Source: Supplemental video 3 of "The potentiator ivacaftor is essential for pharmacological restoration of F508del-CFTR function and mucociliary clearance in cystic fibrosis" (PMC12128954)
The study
The authors grow nasal epithelial cells from cystic fibrosis patients homozygous for F508del-CFTR at an air-liquid interface and test how CFTR modulator drugs, with or without the potentiator ivacaftor, affect chloride secretion, the mucus layer and mucus transport.

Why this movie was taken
It is one of three fluorescence recovery after photobleaching (FRAP) movies (vehicle, ET, ETI). The "ETI" label marks a culture given elexacaftor, tezacaftor and ivacaftor, imaged 3 days after treatment and left unwashed so that mucus accumulates. Green is FITC-conjugated 2 MDa dextran added to the apical side to label mucus. Cinnamaldehyde was given before imaging to stop coordinated ciliary movement. Single confocal panel: by the methods, 5 frames (1.29 s each) before and 120 frames after 30 s of bleaching of a preselected circular region; the interval after bleaching is not separately stated and no clock is printed. Scale bar 100 µm.

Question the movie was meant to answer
How does the fluorescence in the bleached region behave over time after bleaching in this treatment?

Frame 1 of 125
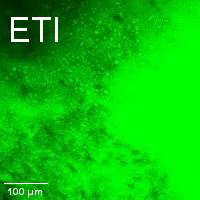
The apical surface of this F508del nasal epithelium carries an unwashed mucus gel, a water-swollen mesh of secreted mucins above ciliated cells. Normally, CFTR lets chloride and bicarbonate out of the cells, water follows, and the hydrated, unfolded mucins can be swept away by cilia. F508del-CFTR misfolds and rarely reaches the membrane; elexacaftor and tezacaftor help it fold and traffic, and ivacaftor increases its channel opening.

The FITC-dextran, at 2 MDa a coil tens of nanometres across, fills this layer and tests how freely large molecules move through it. Bleaching will destroy fluorescence in one spot, so any return must come from unbleached dextran moving in, faster if the mesh is loose and wet. Because cinnamaldehyde has stopped coordinated beating, ciliary stirring should contribute little.

Before the bleach, the dextran is spread unevenly: a broad, continuous pool borders a mottled region with bright grains and dark patches a few to tens of micrometres wide, and one corner is nearly empty. The patches are probably dextran-excluding mucus clumps, cells or debris, and the empty corner may simply lie outside the tilted optical plane. The pool appears saturated, which could hide small concentration differences. A single frame cannot yet show mobility.

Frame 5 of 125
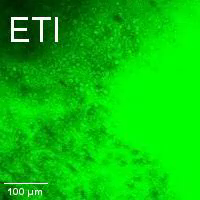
The mucus layer is holding still, with no visible bulk flow across the pre-bleach baseline of about 5 s. The dark patches and the border of the dextran-rich pool keep their positions, while only the fine grain flickers. In other airway cultures, coordinated cilia carry mucus at tens of micrometres per second or more, which would have displaced these landmarks clearly, so the stillness fits the cinnamaldehyde block. It does not rule out weak, uncoordinated beating.

A steady pattern does not mean that the dextran is immobile, because molecules can exchange without changing local concentration. In water, a 2 MDa dextran would diffuse roughly 10 µm in this time, so the small patches that stay dark are more likely places that exclude dextran than gaps it has yet to fill. The saturated pool could still conceal movement. No bleached region is visible yet, and overall fluorescence shows no clear loss from imaging itself, giving a stable baseline for judging recovery.

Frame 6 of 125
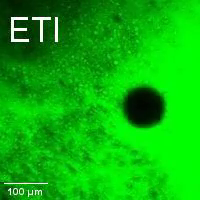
The bleaching laser has destroyed the FITC fluorescence in a disc roughly 95 µm across, inside the dextran-rich pool near its border. This isn't a hole in the mucus: the mucins and the now-dark dextran are presumably still there, so the disc is a zero point for watching unbleached dextran enter.

The disc is nearly black and round rather than drawn out, and distant landmarks have shifted by no more than about 3 µm over the 30 s bleach, so strong bulk flow is unlikely. Its edge fades mostly over about 15 µm, and grain now shows beside it where the pool looked uniform. Dextran exchange across the border during the bleach probably contributes, although stray laser light would also soften the rim, and saturation hides how far the depletion extends.

In water, this dextran should diffuse at about 7 µm²/s, derived from the brain estimate and tortuosity in [PMC5578736]. A disc this wide would then regain half its average signal in roughly a minute, and half its central signal in nearly two. Slower return would point to a mesh that hinders it, but no recovery can be judged yet.

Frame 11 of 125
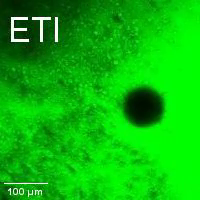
Unbleached dextran is beginning to move into the disc from the surrounding mucus, so at least some of these large molecules are mobile in the gel. The rim softens on all sides and the nearly black core narrows by several micrometres per side, while the centre lifts only barely. Reversal of FITC bleaching would brighten the disc evenly, so inward diffusion fits better. The faint central gain could also come from dextran above or below the focal plane.

The disc stays round and in place, and the surrounding patches hold position, again arguing against mucus flow or ciliary stirring.

If frames are still 1.29 s apart, about 6.5 s have passed, in which this dextran would spread roughly 10 µm in water. The small shift is therefore compatible with free or moderately hindered diffusion. Saturation clips the outer edge, and without the vehicle and ET movies the mobility cannot be credited to ETI.

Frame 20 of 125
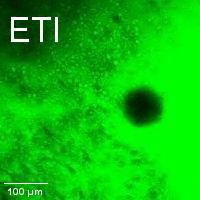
Unbleached dextran keeps diffusing into the disc, and the infilling is becoming slightly lopsided. The rim broadens into a wider gradient and the darkest core shrinks, with the gain strongest on the side facing the dextran-rich pool, so the core now sits slightly toward the mottled mucus. The richer pool probably supplies more unbleached dextran, its true concentration hidden by saturation; a locally looser mesh or a very slow creep of the gel could also contribute. The neighbouring patches hold position, which argues against drift of the whole layer.

The change is gradual, without a jump, and the centre remains close to black. If frames are 1.29 s apart, about 18 s have passed since the first post-bleach image, and in water this dextran would spread only some 15 µm, well short of the roughly 45 µm to the centre. A dark centre therefore does not yet show trapping, and a large immobile fraction cannot be judged this early.

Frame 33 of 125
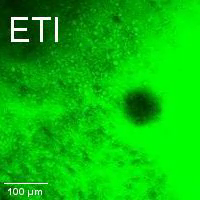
Unbleached dextran is now reaching the middle of the disc, so the mucus mesh lets at least some of these 2 MDa coils travel tens of micrometres. The core rises from nearly black to a dim, grainy signal, and the dark area shrinks gradually to roughly 85 µm, counting mucus dimmer than about 70% of the display range.

The lopsidedness grows: the pool-facing rim advances while the mottled-side rim barely moves, leaving the darkest part on the mottled side. Neighbouring grains and patches shift by only about a micrometre, too little to explain it, though the saturated pool has no landmarks to exclude local flow. A steeper supply from the pool remains the likeliest cause.

At 1.29 s per frame, about 35 s have passed. Free diffusion in water would restore only about a tenth of the signal at the centre by now. The displayed centre has regained about a fifth, but against a clipped starting level that makes recovery look too large, so no strong hindrance shows. Whether a fraction is immobile remains open.

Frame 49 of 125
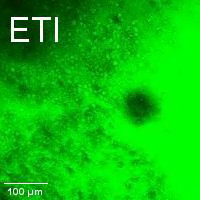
Unbleached dextran keeps diffusing into the disc, and the whole interior is now rising, not just the rim. The core is dim rather than near-black, the gradient around it is broader, and the dark area has shrunk to roughly 75 µm. The rise is gradual, and distant patches creep by only a micrometre or so, so exchange through an almost stationary mucus mesh still fits better than flow.

The pool-facing side remains ahead, leaving the darkest part toward the mottled mucus. Saturation may exaggerate this: where dextran is most concentrated, even a partial refill looks bright, so the mesh need not be looser there.

At 1.29 s per frame, about 55 s have passed. In water, the centre would have regained roughly a fifth to a quarter of its signal. The displayed core has regained about a third, but clipping makes recovery look more complete than it is, so some hindrance by mucins is still possible. With no plateau yet, an immobile fraction cannot be estimated.

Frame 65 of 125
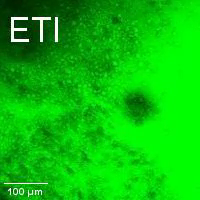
Unbleached dextran keeps mixing into the disc, which brightens throughout while its dark area goes on shrinking at about the same pace, to roughly 70 µm. The interior turns from dark to mid-level, as expected once diffusing molecules have reached the middle from all sides.

The mucus itself is barely carrying them. A bright grain inside the disc and a small dark notch on its rim supply local landmarks: they shift by only about a micrometre in this interval, in step with a slow creep of the surrounding mucus away from the pool. The darkest part lies about 15–20 µm off the disc's centre, so creep can explain only a small share of the lopsided refill. The grain is probably debris or mucus held in the mesh while dextran passes around it. The darkest part is now a band along the mottled side, where less dextran is available or mucus is denser.

At 1.29 s per frame, about 76 s have passed; free diffusion in water would restore roughly a third of the central signal. The displayed core shows about two-fifths, but clipping still flatters recovery. No plateau is evident.

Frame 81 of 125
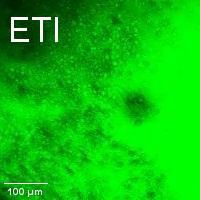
Unbleached dextran keeps entering the disc, but the refill is now gentler, as expected once the concentration difference driving diffusion has shrunk. The pool-facing half brightens most and its edge blends into the surroundings, cutting the dark area to roughly 60 µm, while the edge on the mottled side has hardly moved. The grain in the disc and the patches outside creep by only about a micrometre, so bulk flow still cannot account for the refill.

The dark band beneath the mottled-side edge is brightening steadily, at about two-thirds of the pool-facing half's rate. Dextran may be scarcer there, or denser mucins may slow its exchange; clipping on the pool side complicates the comparison. The rim notch now stands out as a dim patch as its surroundings refill, probably a small clump that excludes dextran.

At 1.29 s per frame, about 97 s have passed, when free diffusion in water would restore roughly two-fifths of the central signal. The displayed core, at about half, is not clearly slower than that. Recovery is still incomplete and rising, so slowing alone does not reveal an immobile fraction.

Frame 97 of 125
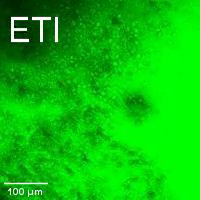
Unbleached dextran is still diffusing into the disc, gradually and without a jump, and both halves now brighten at about the same pace. The pool-facing half has reached a fairly bright level and its rim patch is fading into it, while the band under the mottled-side edge stays clearly darker. The remaining dark area is about 50 µm across.

The band is not stalling. From about 18 s after bleaching until now, its gain has stayed at a little over half that of the opposite side, so the two halves follow nearly the same time course at different heights. That fits a pool-facing side with more dextran, its true level hidden by saturation, better than a band with much slower exchange. Some local hindrance remains possible, because the gradient at the mottled-side rim is still fairly steep. Small bright grains stand out in the band, resembling the mottled region, which may extend beneath the disc and have been hidden by saturation before bleaching. The grains move only with the slow creep of the gel.

At 1.29 s per frame, about 117 s have passed, when free diffusion in water would restore roughly half the central signal. The displayed core shows about three-fifths, with clipping still flattering it, and no plateau is evident.

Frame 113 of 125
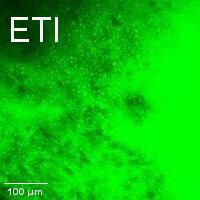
Dextran exchange continues throughout the disc, more slowly but clearly, over these 20 s or so. The pool-facing half and its rim patch blend further into the surroundings, and the band under the mottled-side edge brightens by a similar amount, about 4% of the display range and well above the frame-to-frame flicker. The remaining dark area is about 40 µm across. Grains and neighbouring patches shift by about a micrometre or less, the same slow creep as before and far too little to refill the disc.

The band is now about as dark as the darkest dextran-poor patches nearby. A patch this dark would have shown through the pool before bleaching, so exclusion alone cannot explain it: the band must still be below its starting level. Its steady gain points to unfinished recovery, with less local dextran or denser mucins as possible reasons for the lower level.

At 1.29 s per frame, about 138 s have passed, when free diffusion in water would restore a little over half the central signal. The displayed core has regained about two-thirds of a clipped starting level. A small immobile fraction in the band could still be present, but a region that is still filling cannot reveal it.

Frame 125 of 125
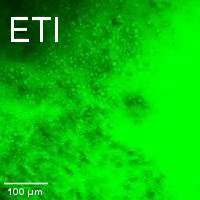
Dextran is still exchanging as the movie ends. Over the last 15 s or so the disc's centre gains about 5% of the display range and the dark band about 3%, while the pool-facing half, already close to the display ceiling, gains least. The grains and neighbouring patches move only with the slow creep of the gel.

At 1.29 s per frame, this is about 154 s after the first post-bleach image. The disc as a whole has regained about 84% of its displayed loss and its centre about 73%, by gradual inward spread. Saturation makes both figures upper limits. Much of the 2 MDa dextran is therefore mobile in this ETI-treated mucus, at a pace within about twofold of free diffusion in water, depending on how bright the clipped pool really was. The band remains darkest but is still filling, so neither a plateau nor an immobile fraction can be read.

Over the same frames, the vehicle disc regains only about 10% and the ET disc about 44%. Freer movement with ETI fits mucus hydrated by restored CFTR secretion, and in F508del bronchial cultures ETI roughly halved surface-liquid viscosity [PMC9569604]. One movie per treatment cannot exclude local variation in the mucus.

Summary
In F508del nasal epithelium, misfolded CFTR leaves airway mucus short of secreted anion and water. Elexacaftor and tezacaftor help CFTR reach the apical membrane, and ivacaftor opens it more, so secretion can hydrate the mucin mesh. Here 2 MDa FITC-dextran tests how freely large molecules move in that mesh after cinnamaldehyde has stopped coordinated cilia.

Before bleaching (frames 1–5), the layer was patchy and steady. Bleaching left a nearly black disc about 95 µm wide (frame 6). Counting 1.29 s per frame from there, unbleached dextran softened the rim by about 6 s (frame 11), lifted the core by 35–55 s (frames 33–49) and turned most of the disc mid-level by 97 s (frame 81). By 154 s (frame 125), the pool-facing half nearly matched its surroundings, while a band toward the mottled mucus was darker but still brightening. The mucus crept only a few micrometres meanwhile, so gradual infilling fits diffusion better than bulk transport.

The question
Fluorescence returns progressively, spreading inward from the rim as the core rises. The displayed disc regains half its loss by about 52 s and 84% by the end; its centre reaches half by about 90 s and 73% by the end, still rising. Frames 6 and 11 show the starting loss, 49 and 81 the steady gain, and 125 the remaining dark band. Much of the dextran in this ETI-treated mucus is therefore mobile, at a pace within about twofold of free diffusion in water.

The movie answers the question clearly in direction, but only partly in amount. Display saturation hides the true starting level, so these percentages are upper limits and the half-times are too short; the frame interval is assumed, and no plateau gives a mobile fraction. In the companion movies, the vehicle disc regains only about 10% and the ET disc about 44% over the same frames. That order supports freer mobility with ETI, though each treatment is represented by one field.

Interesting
1. The band on the mottled side stays darker than the rest of the disc, but gains in near-constant proportion to the opposite side, at a little over half its height (frames 20–97), and keeps rising to the end. Less local dextran is the simpler reading; denser mucins could still slow exchange somewhat. Confidence is high for the parallel rise, low for the cause. Repeated FRAP in pool and mottled areas, with unsaturated detection and MUC5AC/MUC5B staining, would separate these.

2. Bright grains appear within the initially black disc (one by frame 49, several by 125) and move only with the gel's slow creep. Dextran may bind to mucus clumps, debris or cell surfaces and exchange there. Focus change or autofluorescence could contribute. Confidence is moderate for the grains, low for binding. Single-grain FRAP, z-stacks and dextran-free controls would test this.

3. The mottled mucus creeps away from the pool, by about 3–7 µm after bleaching and up to about 10 µm over the whole movie, unevenly across the field; the vehicle and ET fields move by at most about 2–3 µm. Slow gel deformation, leftover ciliary activity or focus drift could cause it. Confidence is high for the displacement, low for the cause. The creep is far smaller than the roughly 25 µm offset of the last dark area from the disc's centre, so it does not explain the lopsided refill. Tracking embedded beads with a fixed reference, alongside ciliary imaging, would tell.

